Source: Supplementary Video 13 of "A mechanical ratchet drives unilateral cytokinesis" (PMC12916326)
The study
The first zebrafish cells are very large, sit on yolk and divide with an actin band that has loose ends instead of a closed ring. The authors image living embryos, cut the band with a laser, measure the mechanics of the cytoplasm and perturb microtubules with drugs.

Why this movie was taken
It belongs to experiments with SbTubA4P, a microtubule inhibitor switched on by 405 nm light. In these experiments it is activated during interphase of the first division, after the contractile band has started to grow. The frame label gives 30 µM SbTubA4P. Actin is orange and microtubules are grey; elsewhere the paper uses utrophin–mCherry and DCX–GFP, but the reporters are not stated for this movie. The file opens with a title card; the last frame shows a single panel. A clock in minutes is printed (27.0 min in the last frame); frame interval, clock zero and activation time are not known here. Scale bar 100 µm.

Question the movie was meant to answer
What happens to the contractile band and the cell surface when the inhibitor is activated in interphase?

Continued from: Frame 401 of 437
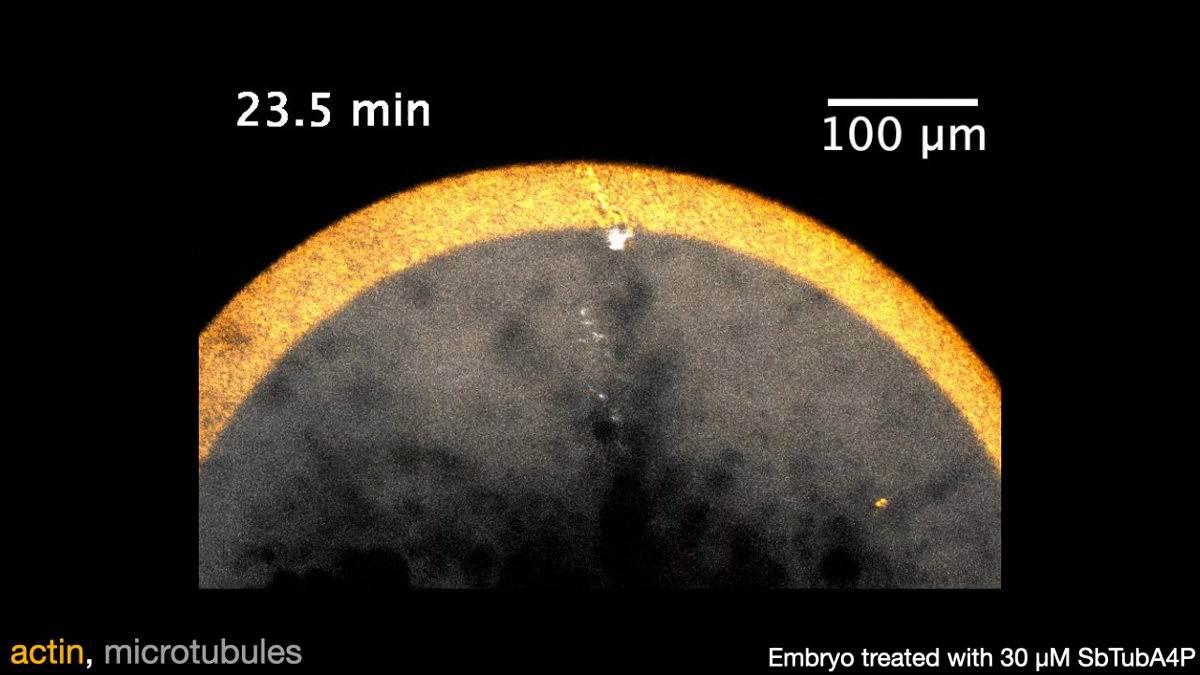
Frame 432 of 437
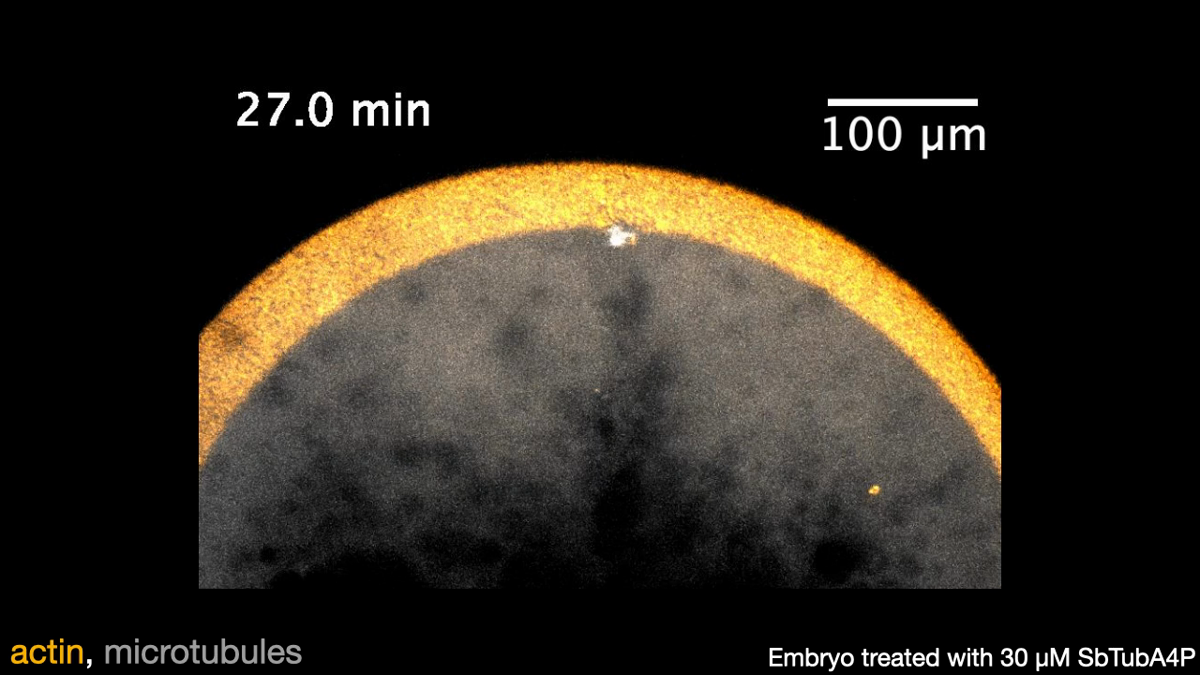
The failed division is now losing its last traces: the band disassembles and the surface stays a smooth dome. The beaded actin line across the rim is still traceable at 25.5 min but barely so by 27.0 min, while the rim's actin stays bright, so band material is probably dispersing into ordinary cortex rather than the whole cortex losing actin.

The microtubule-reporter specks along the former division plane dim steadily and almost vanish by 27.0 min. This argues against sustained regrowth; they are probably dissolving remnants, though loss of focus is possible. The patch at the old furrow tip persists without fibres, favouring aggregated reporter. An actin speck drifts about 8 µm toward the surface, yet the dark midplane zone remains, so mixing is slow.

With no asters or new furrow visible, the record supports two roles: microtubules resist ingression early, then help the band hold its gain. Comparison with an embryo filmed without the drug in the same study supports both, since its furrow sinks more slowly in interphase and is not erased. A light-only control is still needed, because lit SBTubA4P can also generate reactive oxygen species (PMC11892682).

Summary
The first zebrafish cell divides by pulling an open-ended actin band into a yolk-backed dome, while microtubule asters fill the cytoplasm. From −10 to about −3.5 min the asters grew at roughly 20–25 µm/min, as mitotic actin puncta vanished. An actin-poor cleavage line appeared over their boundary at −4 min, lengthened across the visible surface by −3 min, and the outline indented from −2 min. A whiteout at time zero was probably the 405 nm activation.

By 5 min the aster pattern had become smooth haze, while wavy bundles persisted across the division plane; these were gone by 9.5 min. The notch deepened from about 12 µm at 1 min to 38 µm at 5 min, peaking near 46 µm at 7 min. The furrow tip continued to about 10.5 min. It paused until 12 min, then retreated, fastest around 15–18.5 min. The outline was smooth by 21 min, and band actin had nearly vanished by 27 min. Actin puncta returned from 8 to about 17 min, so the hold and early retreat probably fell within mitosis. Microtubules therefore probably resist ingression first, then help the band keep its gain.

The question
After activation, the surface sinks faster, then springs back, and division fails. The notch deepened at about 2.5–4 µm/min before and just after activation (frames 157–167), and at about 8 µm/min from 2 min, with the furrow tip sinking at about 13 µm/min, as aster pattern disappeared (frame 212). The tip kept descending at half that speed while the bundles were lost (frame 257), then regressed (frames 312–401), and the band line dispersed (frame 432).

In an embryo filmed without the drug in the same study (Supplementary Video 14), the tip sank at about 3 µm/min in interphase and 8 µm/min in mitosis, slipped back about 14 µm as mitosis ended, then held. The early speed-up and the total collapse are therefore not its normal behaviour. The cause is still only partly shown: these are single embryos in different views, and no light-only control was seen. The band's own tension and ends were not resolved, so slipping, weakening and poor furrow sealing remain alternatives.

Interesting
First, midplane bundles outlasted the asters by several minutes, fading from 7 min. They may be stabilised overlaps, perhaps related to the furrow microtubule array. The lag is clear, its cause uncertain. Labelling PRC1 or stabilised tubulin, and ablating the bundles, would test their identity and role.

Second, the furrow held from about 10 to 12 min after visible bundles had gone, then began to collapse while mitotic puncta were still abundant. Residual cytoplasmic stiffness may decay slowly, or a change within mitosis may trigger release. I am confident of the delay but not of either explanation. Measuring cytoplasmic stiffness alongside a cell-cycle reporter, and activating the drug at different times, would separate them.

Third, a compact patch of microtubule reporter stayed at the old furrow tip, reporter specks appeared for several minutes where the bundles had been, and a dark midplane zone remained at 27 min. The patch is probably an aggregate, the specks abortive regrowth or remnants, and the zone granules that remix slowly; these readings are tentative. Photobleaching, tubulin staining and granule tracking would test them.

